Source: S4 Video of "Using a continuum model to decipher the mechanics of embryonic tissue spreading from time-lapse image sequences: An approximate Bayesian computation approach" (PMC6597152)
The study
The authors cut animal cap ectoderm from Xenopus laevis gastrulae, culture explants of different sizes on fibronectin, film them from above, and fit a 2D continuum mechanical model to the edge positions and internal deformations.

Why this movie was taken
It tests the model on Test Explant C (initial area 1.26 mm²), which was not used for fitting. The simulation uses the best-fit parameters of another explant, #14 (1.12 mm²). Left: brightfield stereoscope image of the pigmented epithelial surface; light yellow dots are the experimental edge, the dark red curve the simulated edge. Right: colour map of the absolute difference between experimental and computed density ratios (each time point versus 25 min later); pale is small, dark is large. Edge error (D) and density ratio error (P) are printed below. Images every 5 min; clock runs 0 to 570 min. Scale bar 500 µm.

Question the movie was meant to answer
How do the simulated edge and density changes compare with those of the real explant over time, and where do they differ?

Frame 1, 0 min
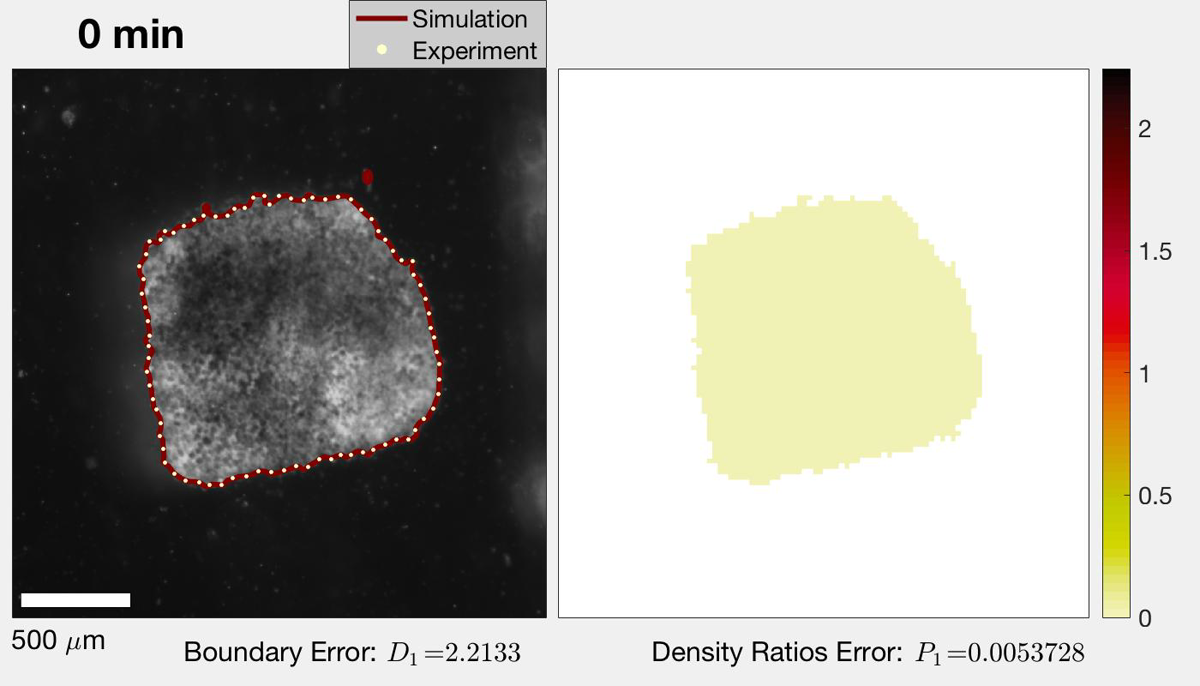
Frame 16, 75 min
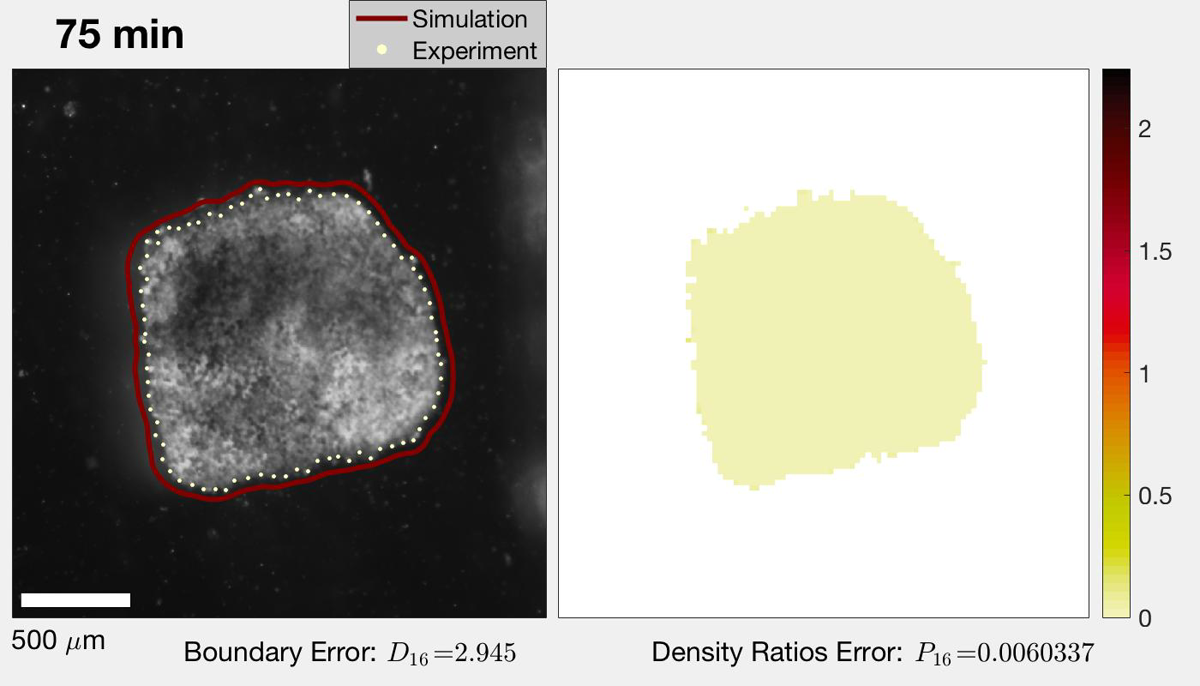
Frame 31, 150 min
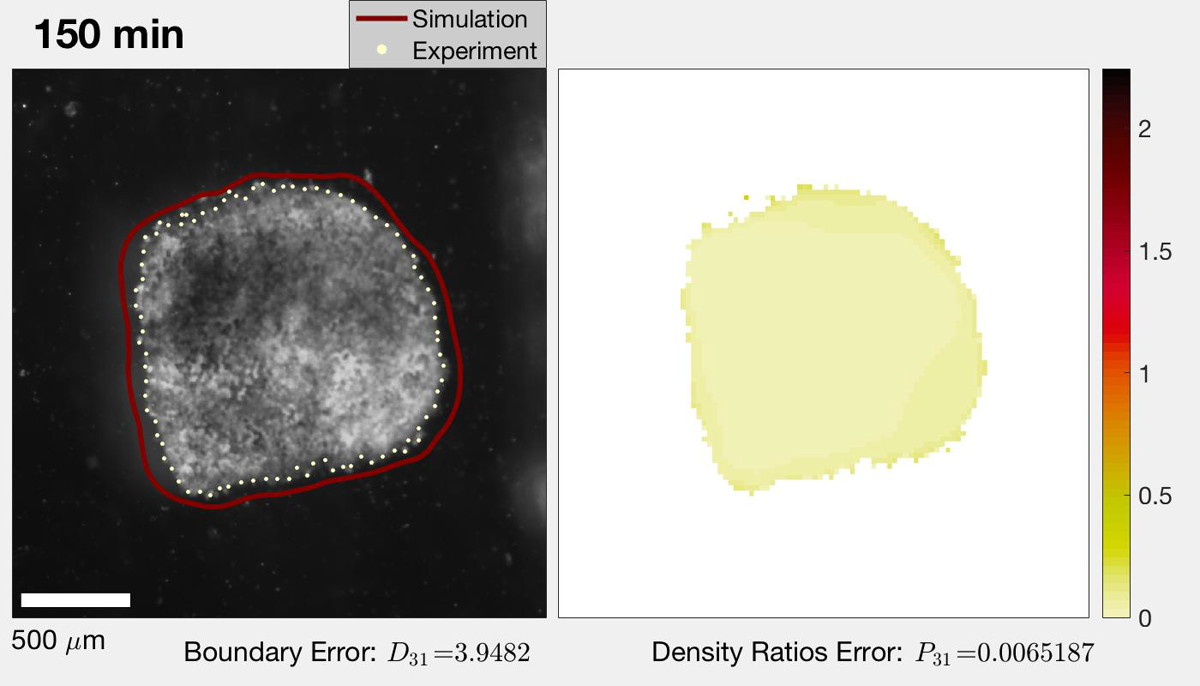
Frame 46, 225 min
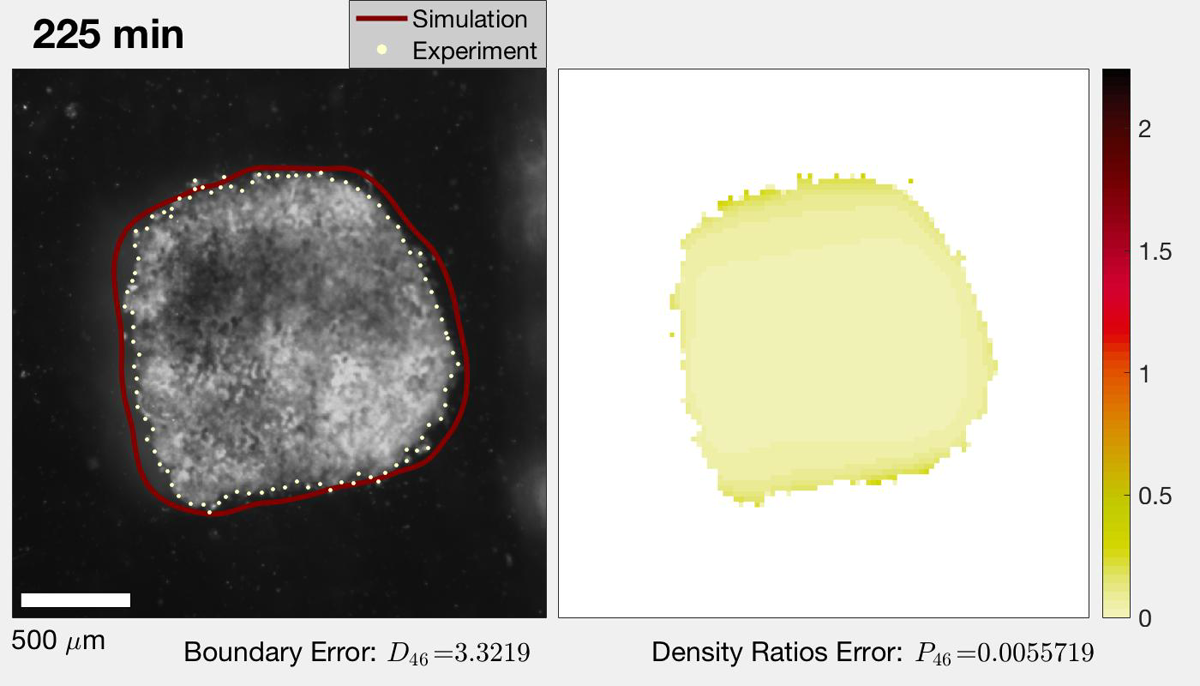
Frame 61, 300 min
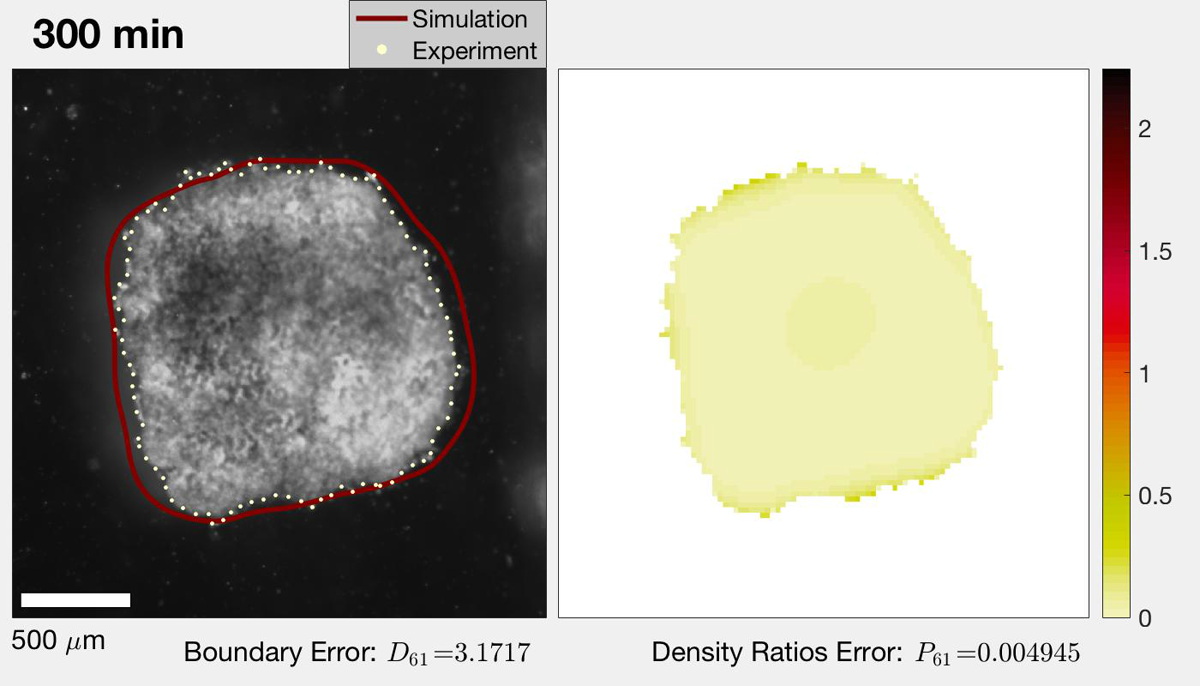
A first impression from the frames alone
The zone of strongest stretch alternates between centre and rim: centre, rim, centre, rim. Seen, as measured in the notes: central pigment expands ahead of the outline until about 100 min, then nearly stops while the outer sheet stretches (about 125-325 min). The centre then stretches faster than the outline (about 350-500 min), and the rim leads again by 570 min. A sheet with fixed elasticity, drag and edge pull should relax smoothly inward from the edge rather than return to central stretch twice. Known: slow strain waves travel through spreading epithelial monolayers in other systems. Inference: this could be a slow mechanical wave with a period of several hours, or unrelated phases such as early dome flattening followed by deep-cell intercalation. Two cycles at most cannot separate these.

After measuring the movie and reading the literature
Frog tissue stretches at centre, rim, then centre
In two of six spreading pieces of frog embryo skin, both of similar size, stretching was strongest towards the centre at first, then nearer the rim, then towards the centre again, as one sequence over nine hours rather than a repeating wave.

The sequence centre, rim, centre is real in Explant C and in one of five other explants opened, #14; it is absent in the other four. The first reader's final step, rim again, is not there. No side view, perturbation or known independent clutch is available, so every cause given here is untested.

Following pigment by optical flow, the core of C expands at about 9% an hour for the first 100 minutes while the outline nearly stalls and tissue near the rim gains little, shrinking briefly near 90 minutes. From 150 to 280 minutes the rim zone extends at 7-8% an hour and the core falls to about 4%. From 360 to 480 minutes the core reaches about 15% while the outline keeps 9%. At least seven of eight sectors agree in each of these phases. A second tracker and longer time steps agree, and synthetic uniform spreading gives no zone difference. Sharpness and brightness show no matching oscillation.

#14 follows the same order and timing (core correlation 0.89). It is of similar size and on the same dark background, so size, clutch and session cannot be separated. Explants B, D and the S1 explant slow at the edge midway without alternating, and #8 is rim-led throughout. An edge pause is therefore not enough to produce the pattern.

I favour a single series of phases: slow edge with spreading centre, then edge crawling, then central thinning. Bulging and flattening seen from above could account for part of the first two. A travelling wave is unlikely: although rim changes tend to come first, there is one cycle at most, minima jump between outer and inner domains, and C's outer zone has its greatest rate at the very end.

I also solved a disc version of the paper's model with the Fig 4C parameters. It matches the final area but gives almost no central stretch, below 0.03% an hour, whereas every one of the six explants stretched at 2.6% or more in its core in every window. This is not the authors' code, but it suggests that fitting the outline does not capture what the centre does.

The paper plots the outline pause for these two explants (Fig 1C) but never compares centre with rim; Fig 4C cannot show it. The nearest known result opened is periodic waves in MDCK sheets; tissue-autonomous radial intercalation offers a possible central source. What remains new is the order of events in two explants and a late central rise without a faster outline.

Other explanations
(a) Slow inward-moving strain wave or relay, about 12%. For: outer minimum at 75-90 min precedes core minimum at 225-240 in both; in #14 outer maximum at 180 precedes core maximum at 465-480. Against: one cycle at most; depths 0.15-0.45 share a minimum at 60-90 min and depths >0.6 one at 225-240, a jump rather than steady travel; in C the outer bands' largest rate is at 570 min, after the core, although a lesser early outer peak exists near 240; absent in 4 of 6.
(b) Bulging then flattening seen in projection as main cause of phases 1-2, about 20%. For: top view only, thick explants. Against: does not by itself explain the third phase. Needs side views; untested.
(c) Artefact of tracking, focus or brightness, about 3%: two trackers, null, sectors and a second explant oppose it.
(d) Shared dish or temperature event, about 5%: would readily explain common timing of C and #14; as a plain rate change it would not move core and outer in opposite directions.

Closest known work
Nearest opened: PMC5990758 (passages). MDCK monolayers show velocity-gradient waves moving backwards from the front, period about 2 h, more than 10 periods. Same: tissue-scale, hours-long strain changes in a spreading sheet. Differs: sustained and periodic in a monolayer; here one sequence in a multilayer.
PMC4865533 (passages opened): radial intercalation is tissue-autonomous and needed for Xenopus epiboly spreading; supplies a possible central source; no centre/rim timing in the passages read.
PMC6597152 (source, opened): outline pause only.
PMC5364273 (abstract only): active surface expansion in zebrafish doming.
What is left as new: the centre-rim-centre order in two explants, with late central stretch rising while outline rate does not. Search was limited to six queries.

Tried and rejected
Measurements against the finding or my reading:
- Rim leading at 570 min: not found; core exceeds outer in C (+2.4) and #14 (+9.0).
- Generality: 4 of 6 explants lack the sequence; in #8 the outer zone leads throughout (-5 to -12 %/h). Clear late core lead: 2 of 6; D and S1 only +1.7 and +2.0.
- Antiphase by simple correlation: weak, r = 0.12 in C and -0.46 in #14.
- Edge pause as sufficient cause: weakened, since B, D and S1 slow at the edge without alternating. Their outlines are also noisy, so this is not decisive.
- At 30 min in #14 the middle zone equals the core (11.6 v 10.8) and the edge still moves at 8.3 %/h; at 150 min the core of C still exceeds the outer zone. Phase borders are approximate.
- Outermost strip not used: it mixes outline error and newly emerging margin.
Sharpness falls steadily in both zones, so late tracking is less certain (median patch match 0.83 v 0.87-0.93 early).

